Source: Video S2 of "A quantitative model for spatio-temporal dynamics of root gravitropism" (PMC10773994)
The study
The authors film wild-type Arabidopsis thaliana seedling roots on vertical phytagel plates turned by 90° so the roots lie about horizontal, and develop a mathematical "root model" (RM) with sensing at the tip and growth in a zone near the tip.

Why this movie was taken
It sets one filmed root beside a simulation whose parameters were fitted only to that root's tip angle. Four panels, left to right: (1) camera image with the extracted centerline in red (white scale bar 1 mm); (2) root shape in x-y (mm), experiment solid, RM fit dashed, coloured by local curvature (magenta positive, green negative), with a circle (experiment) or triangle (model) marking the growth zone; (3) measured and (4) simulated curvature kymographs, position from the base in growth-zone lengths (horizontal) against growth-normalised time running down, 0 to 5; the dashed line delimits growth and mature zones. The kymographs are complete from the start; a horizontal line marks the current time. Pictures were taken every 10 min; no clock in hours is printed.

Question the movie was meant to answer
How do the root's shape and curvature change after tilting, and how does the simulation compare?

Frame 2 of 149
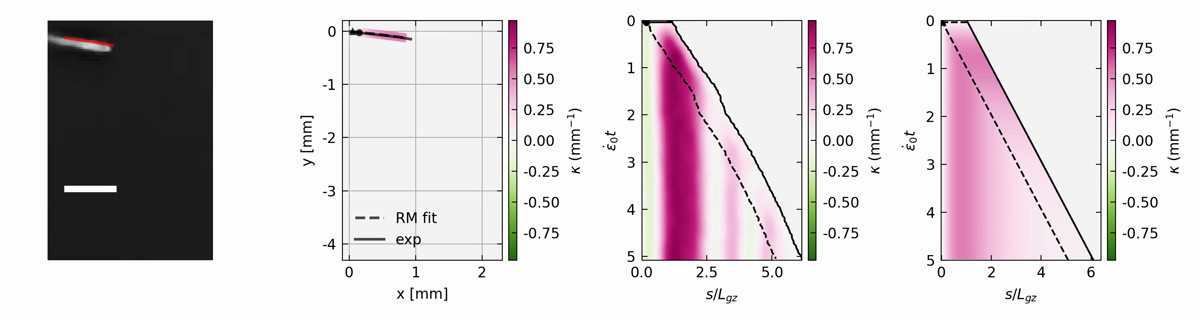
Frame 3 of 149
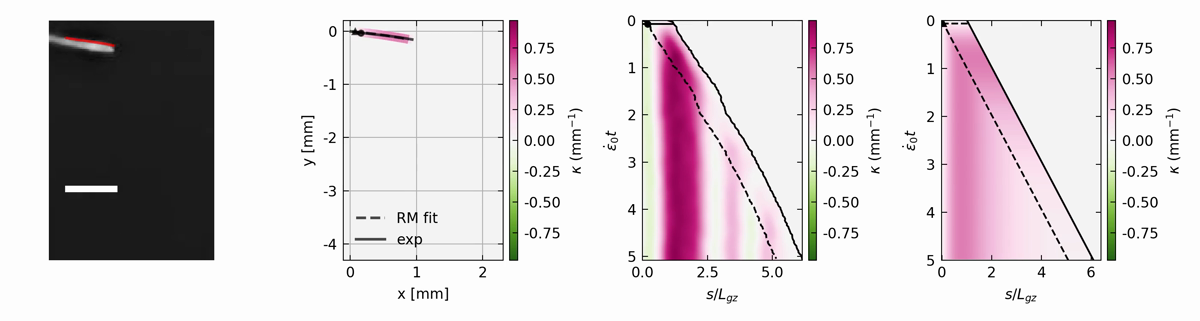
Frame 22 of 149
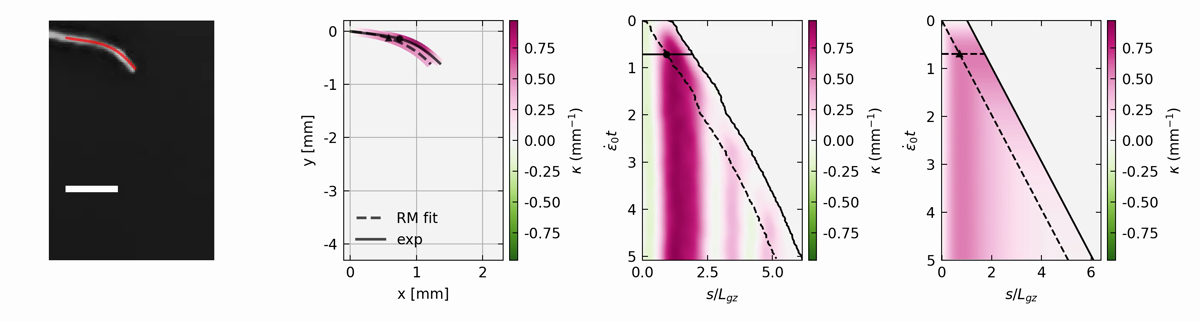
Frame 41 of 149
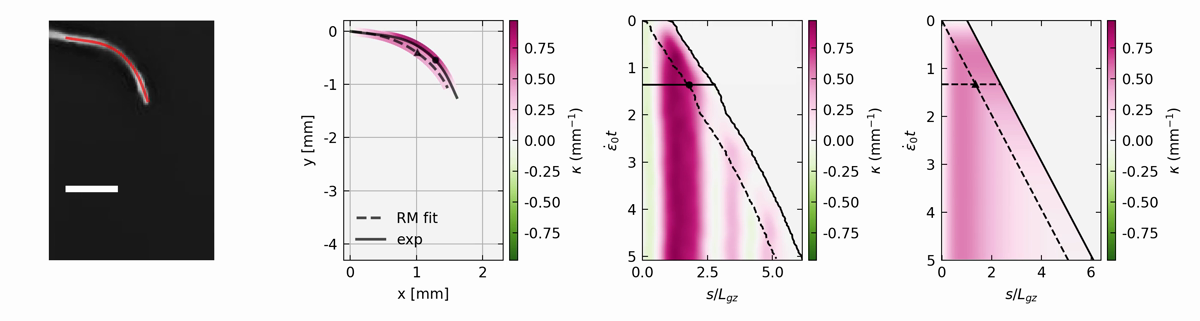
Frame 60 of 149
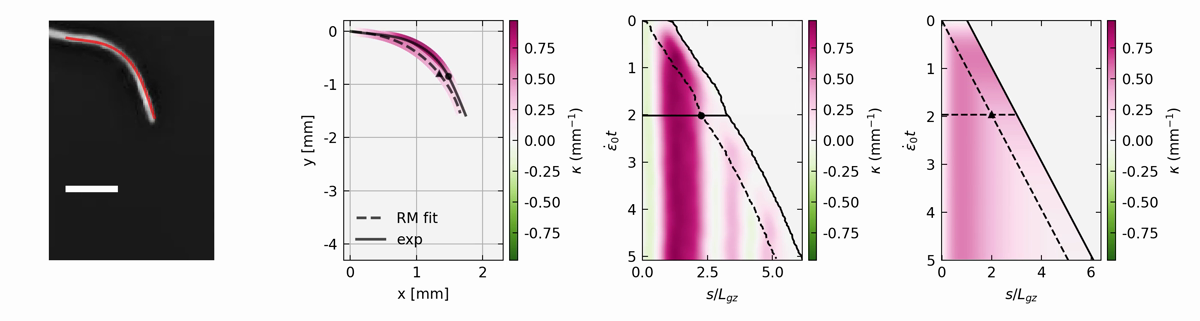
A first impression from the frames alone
The main bend looks like an arc of near-constant curvature that ends abruptly, as if bending were switched on and off rather than fading with tilt. Frames: the measured main bend is a dark band of almost even strength with a short distal edge. It drops to nearly flat tissue while the tip is still almost 20° short of vertical. The model instead stores a gradient that fades smoothly as the tip turns down. Known: a response proportional to the sine of tilt should weaken steadily during the turn, so later tissue should carry less curvature. In other work, auxin asymmetry in Arabidopsis roots falls off sharply around a mid-range angle. Inference: this root may have bent at a saturated rate and then stopped, with the abrupt end delayed by bending already under way. This would explain both the sharper bend and the plateau after it, which the notes treat separately. Caution: the band lies near the top of the curvature scale, so clipping or smoothing could hide a gradient.

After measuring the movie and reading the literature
Root's main bend stops short of vertical
In the one root filmed, the turned root curved strongly until its tip was about 20° short of straight down and then grew almost straight for several hours, whereas the fitted model predicts bending that fades gradually.

When a root is turned on its side it bends until its tip points down, and the bend is frozen into tissue that has stopped growing. The paper's model makes bending proportional to the sine of tip tilt, damped by the root's sense of its own curvature, so curvature fades over several growth-zone lengths. The first reader thought this root instead made an even arc that ended abruptly. There is one filmed root, no auxin reporter and no second movie of a real root, so the cause cannot be tested here.

In this root (1 of 1) the abrupt end is real. The band is not clipped: it peaks at 0.947 per mm against a scale end near 0.976. Curvature stays within 10% of peak from 1.26 to 2.04 growth-zone lengths, then falls from 80% to 20% between 2.21 and 2.69. The model peaks at 0.57 and is still near 0.2 at position 3. In the camera image, curvature drops from 0.87-1.0 to 0.14-0.32 per mm within 0.2 mm with 4 of 4 masks. The arc itself is a broad hump with a mild decline, and the masks disagree about its interior, so evenness is not established.

The tip turned at 50-60 degrees per unit of normalised time up to about 63°, then stopped near 72° until about time 2.2. Growth later slowed by more than half, but only after turning had nearly stopped, so it did not start the stop.

In simulations with a realistic growth profile and a free bending zone, a sine response aimed at vertical explained 79-83% of the profile's variance; one cut off short of vertical explained 97-99%. Against a true switch: step fits cannot make the later drift to 89° or the later curvature bumps, a nearly linear response with its zero near 59° fits to 97%, and assumed delays move the threshold between 66° and 49°. What is supported is that bending drive, an inferred quantity, fell near zero before vertical in this root. A switch, a temporary off-vertical target and an oscillation remain open.

The paper plots the deviation without discussing it (Fig. 5A inset, 5B, S3). Against generality, a second root in Fig. 2C shows a faint tail without a clear gap, and the population mean tip angle shows no plateau. A tipping-point mechanism for root auxin is already published; I could confirm only its title. The deposited angle trajectories for many roots are the next test.

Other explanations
1. Graded response about a temporary off-vertical target (top light, lid or gel contact, other cue). For: offset sine plus proprioception and delay R2 0.92; near-linear tanh with zero at 59° 0.97; the tip later drifts to ~89°. Against: sharper laws fit somewhat better (0.99). About 35%; compatible with drive reaching zero short of vertical.
2. Oscillation or waving over a graded response. For: later bumps of 0.39 near s=3.6 and a smaller one near 5.0, with near-zero or slightly negative gaps; Fig. S4 shows a fall and second rise; slight straightening in the camera image. Against: the delayed-sine fits did not give the gap. About 25%, compatible with 1.
3. Sine law with realistic growth. Variable growth speed drops out in arc-length coordinates if bending is proportional to growth (inference); triangular profile plus localised zone still leaves a long tail (0.79-0.83). Signalling that does not scale with growth was not tested. About 10-15%.
4. Growth slow-down ended the bend. Ordering is wrong: turning mostly stopped by frames 34-40, growth fell from about frame 43. It may have prolonged the plateau. Under 10%.
5. Clipping, smoothing or tracing artefact. Peak is below scale end and the edge is in the raw image with 4 of 4 masks. Under 5% for the end; evenness inside the arc could still be smoothing.

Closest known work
Nearest opened: PMC10773994 (source): same root and plots, sine law, deviation not discussed. Left as new: the measured sharp end, the order of turning stop before growth slow-down, and the comparison of sensing laws, all for one root.
PMC7601833 (review, passages opened): auxin-gradient transmission to the bending zone; cites Band et al.; returned passages describe no stored-curvature arc.
Band et al. 2012, 'Root gravitropism is regulated by a transient lateral auxin gradient controlled by a tipping-point mechanism': not opened (PMC3311388, an id from memory, is not in the open collection); title confirmed in a check. From memory, unverified: auxin asymmetry is lost around a mid-range tip angle (~40°). Same: signal ends before vertical. Different: auxin reporter; my zero-delay threshold is 66-68°, reaching 49° only with an assumed 0.6-unit (~3 h) delay.
Abstracts only, not opened: PMC9187721 (mechano-sensing model of root waving), related to the later bumps; PMC11706685 and PMC6288823, root posture and angle.

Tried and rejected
First colour decoding from the compressed colour bar gave a false plateau at 0.765; replaced by the true colormap. One tip-angle script failed, rerun. First and last kymograph rows gave bad lengths and were left out of fits. Delay alone did not rescue the sine law. Saturation with its zero at vertical did not help (0.79). Growth slow-down as cause rejected on timing. Tip width and brightness show no abrupt change at the stop; slow out-of-plane growth is not excluded. My refit of the uniform root model gave gamma ~1.0, not the paper's 1.6, because I fitted the bend profile as well and fixed the start angle at 8°; it is not a reproduction of their fit. Fits used local optimisers with few starts, a growth-zone length of ~0.80 mm from my scale estimate, and smoothed data from one root; R2 differences are descriptive, without formal model comparison.

